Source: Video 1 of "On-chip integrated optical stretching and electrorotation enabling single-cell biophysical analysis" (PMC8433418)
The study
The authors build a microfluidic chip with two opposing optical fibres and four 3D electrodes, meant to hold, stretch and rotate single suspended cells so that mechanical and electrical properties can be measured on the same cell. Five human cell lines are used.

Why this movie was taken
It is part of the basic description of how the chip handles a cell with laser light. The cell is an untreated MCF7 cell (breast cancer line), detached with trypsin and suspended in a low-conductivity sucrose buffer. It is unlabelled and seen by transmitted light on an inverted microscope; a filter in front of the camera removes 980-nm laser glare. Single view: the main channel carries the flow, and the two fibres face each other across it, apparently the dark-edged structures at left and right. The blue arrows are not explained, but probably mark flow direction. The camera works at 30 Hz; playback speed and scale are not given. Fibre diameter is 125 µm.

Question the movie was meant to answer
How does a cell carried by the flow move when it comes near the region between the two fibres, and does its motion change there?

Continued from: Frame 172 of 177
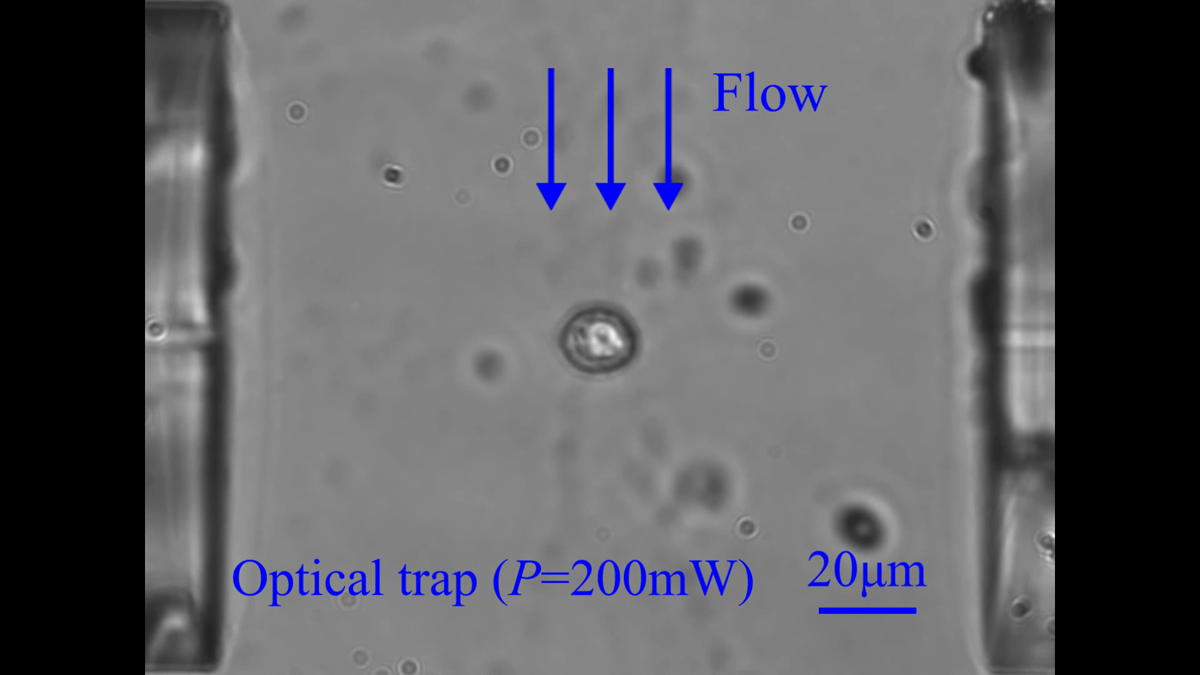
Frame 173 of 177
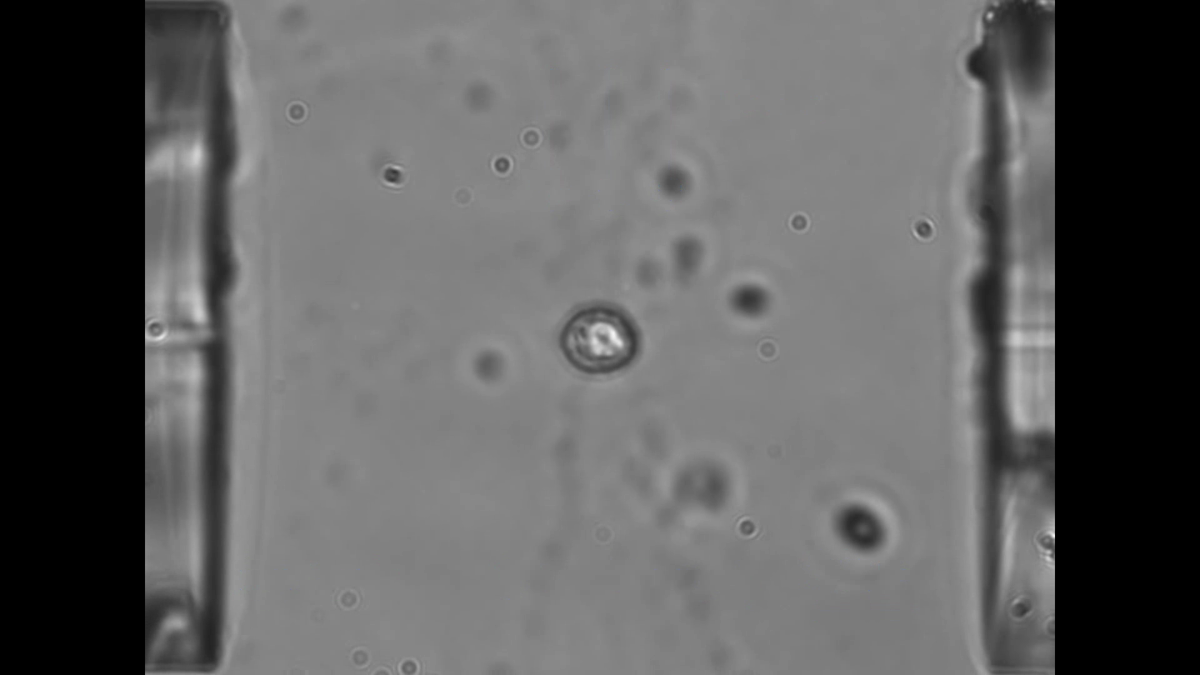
The optical trap still appears to hold the MCF7 cell on the fibre axis, because the cell neither slips downstream nor visibly changes shape in this single step. Any advance toward midway is at most about a pixel (0.2 µm), so this frame cannot show whether the scattering forces have balanced.

The flow and trap-power labels have disappeared, but that does not by itself mean the laser is off, since the movie also began without them. Inertia is negligible for a body this small, so a released cell should be swept off immediately. Even its earlier drift of about 10 µm/s would move it two or three pixels in this step, which probably spans an omitted camera frame, and faster flow at its present height would move it farther. I see no such shift, but one frame is a weak test; a few more without downstream drift would support continued trapping.

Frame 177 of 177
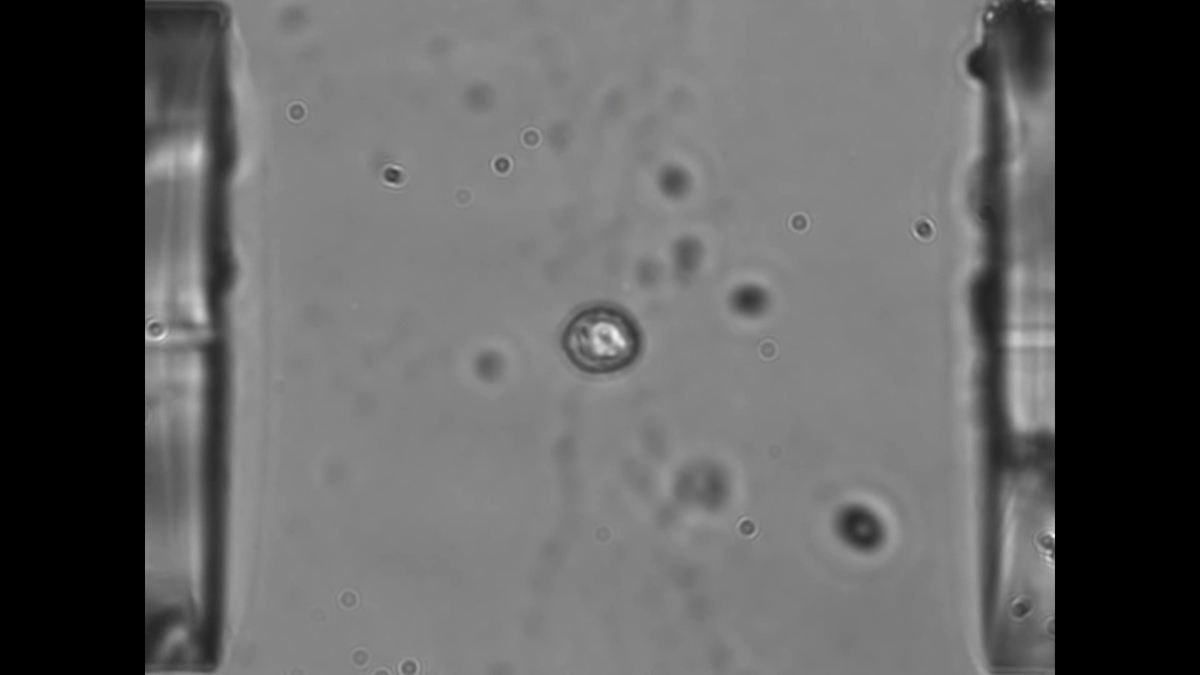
The optical trap still holds the MCF7 cell on the fibre axis at the end of the movie, as a weak net scattering force moves it to within about 1 µm of midway. It advances roughly 0.4 µm in four frames without measurable downstream slip. That is about 3 µm/s, but a one-pixel error prevents calling it a real slowing from 4–5. The body overlying the nearer fibre still creeps downstream, so flow persists there, and the lost labels probably do not mean the laser is off.

The movie therefore shows a cell drifting with the flow, accelerating near the axis, then stopping downstream and travelling across the flow toward midway. Transverse confinement and unequal scattering forces explain that sequence best. Final axial balance is not seen. The outline is stable now; the few per cent of lengthening soon after capture came while the inner texture was turning over, so it could be reorientation as well as stretch. The movie demonstrates capture and transport, and does not test cortical mechanics or viability.

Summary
A rounded, trypsinised MCF7 cell refracts more strongly than the sucrose buffer, so light can pull it toward a beam axis while flow drags it along. Times assume a 30-Hz camera and count the one camera frame in six that playback appears to omit.

After an opening in which everything is almost still, probably held frames, the cell drifted at about 10 µm/s until roughly frame 48 (1.9 s), probably in slow fluid near a wall. It then sped up, reaching about 75 µm/s at frame 56 (2.2 s) beside the fibre axis, while its rim and internal texture changed, suggesting a shift in height. By about frame 59 (2.3 s) it had stopped moving downstream.

From there to frame 177 (7.0 s) it held the axis and travelled about 31 µm across the flow toward midway, slowing from about 9 to 3–4 µm/s. Transverse confinement best explains the hold, and unequal scattering forces the sideways transport. It ended within about 1 µm of midway, still creeping. In the first 40 frames or so of capture its texture turned over and its outline lengthened some 4–5% along the axis; both then stayed constant.

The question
The cell first drifts slowly along the flow (frames 7–48), speeds up sharply close to the axis (50–56), stops downstream on it (by about 59), then turns and moves along it toward the midpoint (59–177).

The movie answers clearly that the motion changes there, and how. It answers only partly why. Stalled flow is excluded in the channel as a whole: one defocused body passes the cell during its acceleration and runs on at about 150 µm/s as the cell halts (44–62), and others pass while it is held (about 96–113 and 124–157). Stalled flow would not explain the sideways travel either. But no laser-off comparison is shown, flow at the cell's own height is unknown, and some acceleration may reflect entry into faster fluid or, briefly, drag from the passing body. Final axial balance is not reached.

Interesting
1. The cell's dark, lens-like rim thins and internal texture appears as it enters the beam (53–57). The beam may lift it off the floor into its own plane. Moderately sure. Side-view imaging or calibrated defocus, with the laser on and off, would test this.

2. The inner texture rearranges after capture but is nearly fixed from about frame 100. The cell may turn until its shape or an eccentric nucleus fits the beams, and then stay locked; movement of organelles or a small height change could look similar. Moderate confidence. Labelling the nucleus and tracking it at several powers, alongside fixed cells, would separate these.

3. The outline lengthens 4–5% along the axis during that same period, with little change across it. It was already oval before the beam, although out of focus. Turning an oval cell into line with the beams would explain this; a slight stretch at 200 mW would too. Optical stretchers usually trap at low power before raising it to stretch (PMC6189960), and another movie of this study takes 200 mW as the unstretched reference, with 11.4% added by 800 mW in MCF7. If 200 mW already aligns or strains the cell, that baseline is not its free shape. Low to moderate confidence. Stepped power from near zero, with the nucleus labelled, would test it.

